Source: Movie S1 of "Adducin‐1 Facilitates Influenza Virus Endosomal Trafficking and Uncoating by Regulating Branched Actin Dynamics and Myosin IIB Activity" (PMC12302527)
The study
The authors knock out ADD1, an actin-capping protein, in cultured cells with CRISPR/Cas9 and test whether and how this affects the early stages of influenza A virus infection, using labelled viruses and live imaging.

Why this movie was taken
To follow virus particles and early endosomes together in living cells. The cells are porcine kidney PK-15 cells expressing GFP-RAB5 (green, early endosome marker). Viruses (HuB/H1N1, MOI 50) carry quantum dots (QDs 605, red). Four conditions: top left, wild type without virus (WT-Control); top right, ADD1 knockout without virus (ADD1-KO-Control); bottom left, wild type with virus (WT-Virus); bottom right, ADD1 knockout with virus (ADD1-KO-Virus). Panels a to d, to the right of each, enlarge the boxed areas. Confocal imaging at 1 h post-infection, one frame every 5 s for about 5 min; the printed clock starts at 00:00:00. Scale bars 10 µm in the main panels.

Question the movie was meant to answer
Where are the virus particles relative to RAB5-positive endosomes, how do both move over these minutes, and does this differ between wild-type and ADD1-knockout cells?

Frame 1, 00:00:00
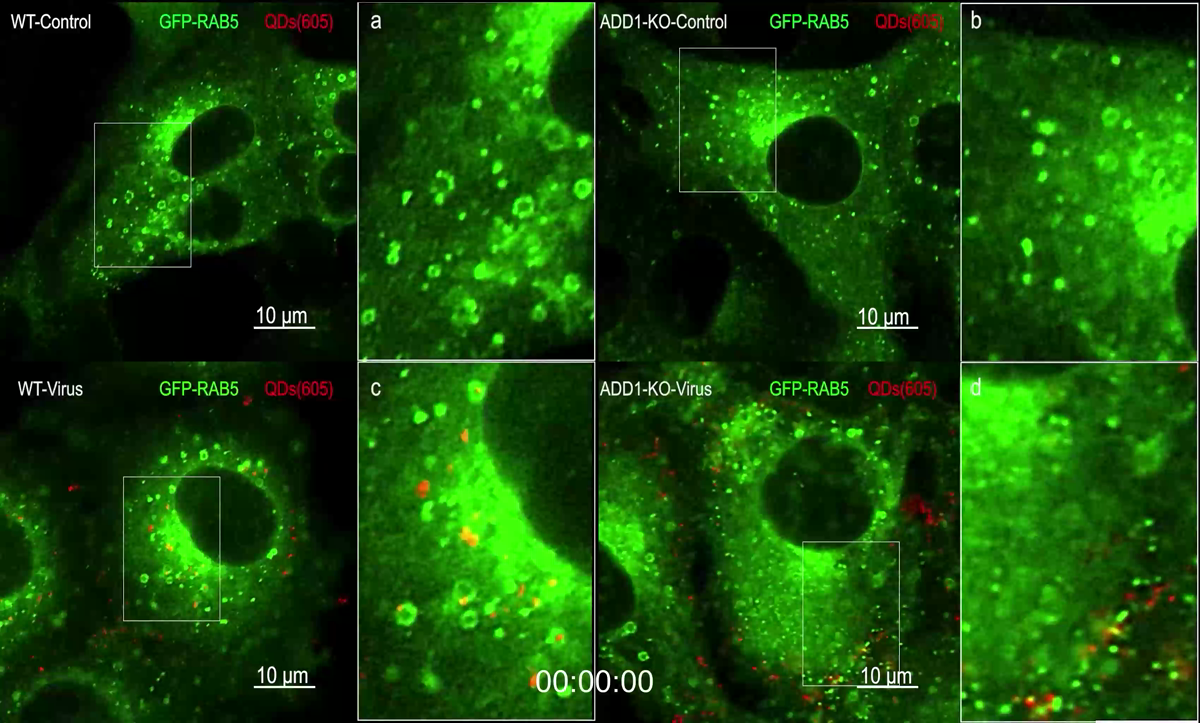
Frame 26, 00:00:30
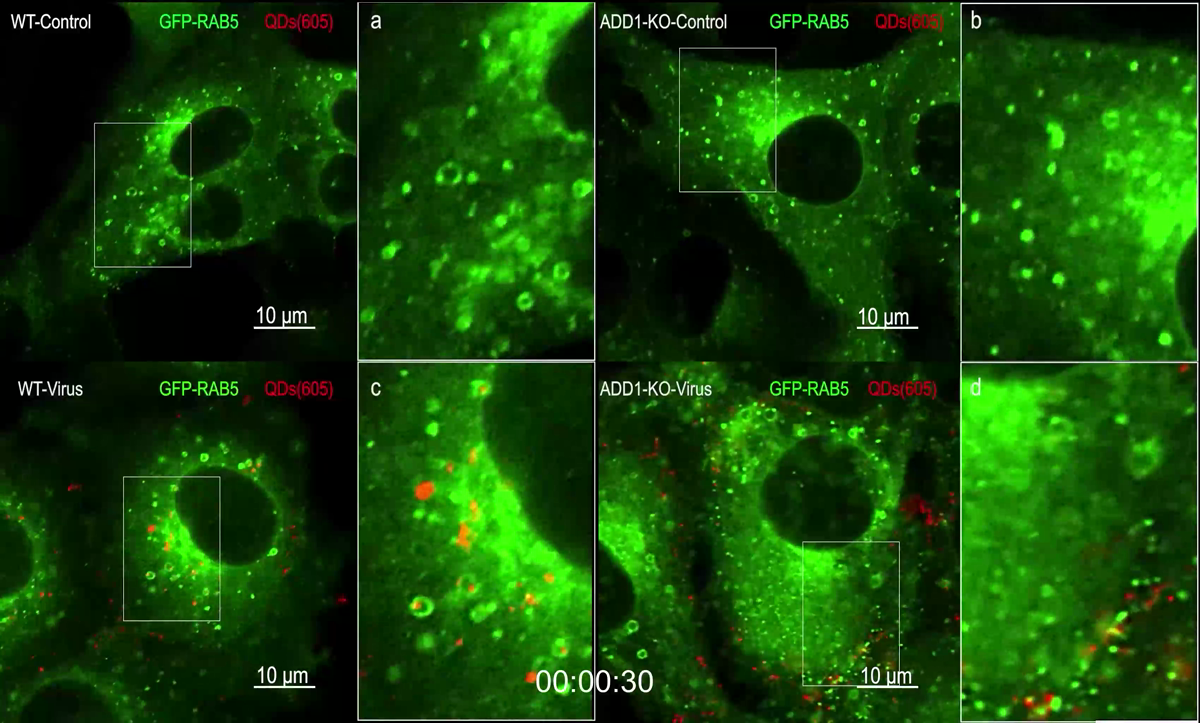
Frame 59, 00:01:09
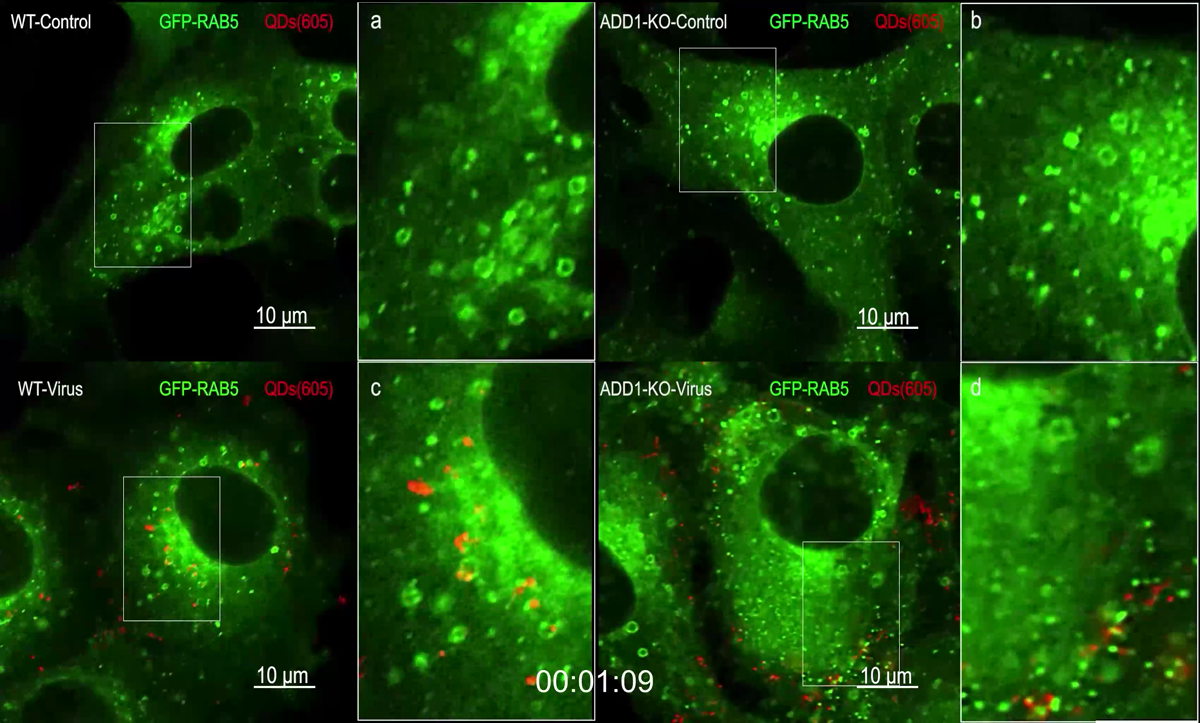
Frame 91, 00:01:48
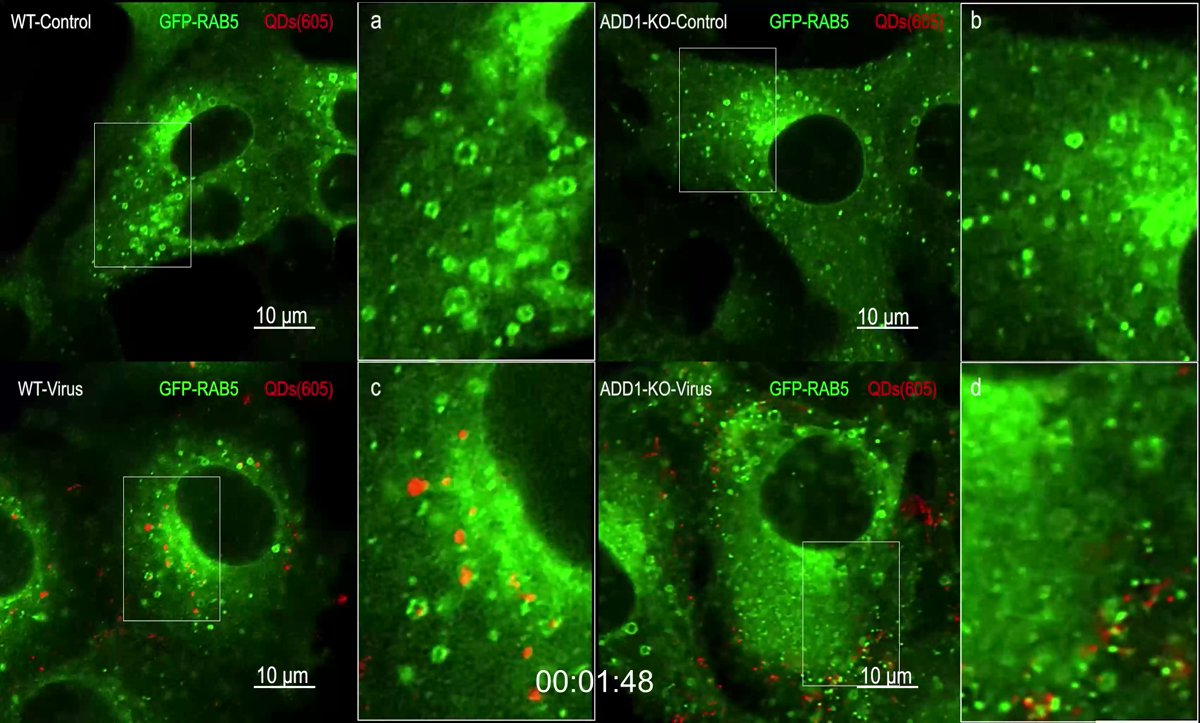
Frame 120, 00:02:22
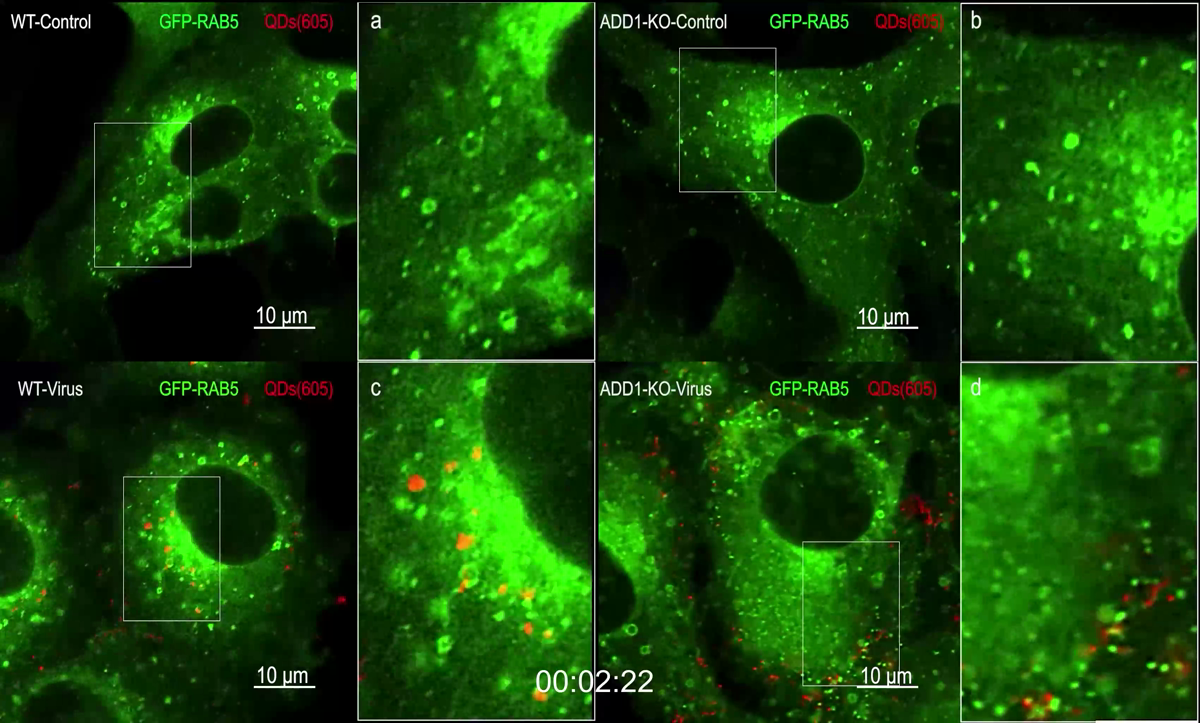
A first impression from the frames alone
Virus and neighbouring RAB5 puncta are immobile together for about 5 min. Seen: QD spots and most small RAB5 puncta among them keep the same layout from start to end, whereas endosomes in the uninfected knockout rearrange. Established: ADD1 caps actin barbed ends and links spectrin to them. Inference: altered cortical actin may cage nascent endosomes with their cargo, which differs from virus simply failing to reach endosomes. The plane may instead graze the adherent surface, and some dual-signal spots may be QD bleed-through or stuck particles rather than endosomes.

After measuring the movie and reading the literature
Whole infected knockout field is unusually still
In the one filmed field of infected cells lacking Adducin-1, virus spots and small early endosomes keep their places longer than in the three other panels, but virus-free endosomes there are just as still, so the movie does not show endosomes being caged together with their virus.

Limits first. The claim rests on one infected-knockout field with one main cell and part of a neighbour. The tests that would decide the cause (matched imaging depth, more cells, actin in the same cell, ADD1 rescue) cannot be run on this material.

After influenza virus enters, it normally rides in small early endosomes that move inward. The first reader saw virus and neighbouring RAB5 endosomes staying put together at the edge of the infected ADD1-knockout cell, and suggested that altered cortical actin cages them.

The stillness is there. Over 36 s, 1280 of 1964 RAB5 spot-pairs in the main cell are refound within 0.25 µm (0.65), against 0.34, 0.26 and 0.31 in the other panels; virus 0.61 against 0.37 in infected wild type. After nearly five minutes about a third remain, so 'from start to end' overstates it. The contrast survives drift correction and matching for spot contrast and size. Compression freezes many blocks between 5-s steps, so only inferred keyframes were compared.

Joint caging does not follow. The stillest RAB5 lies in the lower body away from the virus band (313 of 386, 0.81), and the neighbouring cell is as still (0.63). In panel d, 38 of 41 static RAB5 spots carry no virus signal. Two measurements lean the other way: RAB5 near virus is more persistent at longer times (0.52 versus 0.41 at 144 s; 0.37 versus 0.25 at 288 s), and the closest virus-RAB5 pairs move together weakly (0.18). These leave a small local effect possible.

Other movies do not contain the same combination. Uninfected knockout in S4 is slightly stiller than wild type at 36 s (0.25 versus 0.17) but not at 288 s; in S2 infected cells of both genotypes match by spots, though green image correlation is higher in the knockout; in S7 virus is stiller in the knockout (0.69 versus 0.45).

The paper already reports viruses that 'vibrate in place', slower RAB5 in uninfected knockouts and trapping on branched actin. CapZ loss gave a very similar RAB5 phenotype (PMC8654373). I did not find RAB5 motility in infected knockout cells in what I read; the supplement's figures could not be displayed.

I conclude: one low-motility field, cause untested. Imaging plane or cell condition is somewhat likelier than actin retention, and the two may combine. The next step is RAB5 persistence in many infected and uninfected cells of both genotypes at matched height, with rescue.

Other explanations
1) Denser branched actin after ADD1 loss retains small RAB5 vesicles and virus (authors' model), field-wide. For: Fig 4i-o and 5a-k, S7 virus persistence, S4 slight KO excess at 36-72 s. Against as sole cause: uninfected KO in S1 (0.26) and S4 (0.25) is nowhere near 0.63; source mean speed is only modestly lower in KO (about 0.22 versus 0.26 µm/s read from Fig 4l, n=3 cells). About 0.35, and it may combine with the first account.
2) Infection and knockout together arrest RAB5 cell-wide. For: only that field is still. Against: one field; S2 spots equal between infected KO and WT (RAB7 marker). About 0.08.
3) Local cages holding an endosome and its cargo. For: near-virus RAB5 excess at 144-288 s; displacement correlation 0.18 at 4-12 px (127 non-independent pairs, crosstalk possible). Against: at 12 px and beyond correlation is 0.05; virus-poor region is stillest. About 0.05.
4) Compression, drift or signal quality. Inflates 5-s stillness; contrast survives keyframes, drift correction and contrast matching. Under 0.03.
5) QD bleed-through or stuck particles. Bleed-through cannot explain virus-free static RAB5 (38 of 41). Some still QDs may be outside cells or on the surface: the red clump beside the KO cell and red aggregates at the WT-Virus edge are equally still. This may explain part of the virus stillness.

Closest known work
PMC8654373 (eLife 2021, opened, passages): CapZ knockout raises F-actin round early endosomes; RAB5 vesicles show random, slow movements underneath the plasma membrane and shorter distances. Same kind of phenotype and mechanism; differs in capping protein, HeLa cells, and no virus imaging in the passages read. PMC12302527 (source, opened): same virus stillness, and slower RAB5 in uninfected KO; differs in not measuring RAB5 in infected KO. What is left as new is only one field of field-wide RAB5 persistence in infected KO. PMC5469940 (abstract only): myosin VI ties peripheral RAB5/APPL1 endosomes to cortical actin. PMC6362069 (abstract only): QD-labelled PEDV shows restricted motion near the membrane without knockout.

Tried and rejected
Frame-by-frame tracking (median 5-s step 0.11 px in infected KO versus 0.72-0.76 px) set aside because unchanged codec blocks inflate it. Sub-region correlations overlapping box lines or the scale bar (a check band; a check maps) set aside. Red image correlation in S2 control panels (0.9+) reflects fixed labels or an empty channel. S8 spot counts used wrong panel boxes (it has two stacked panels) and include overlays, so they are not used. Global fixation rejected: upper-left perinuclear RAB5 falls from 0.50 to 0.24 between 36 and 144 s. Signal quality rejected by contrast matching. The neighbour's virus (4 of 27) is too sparse to interpret.

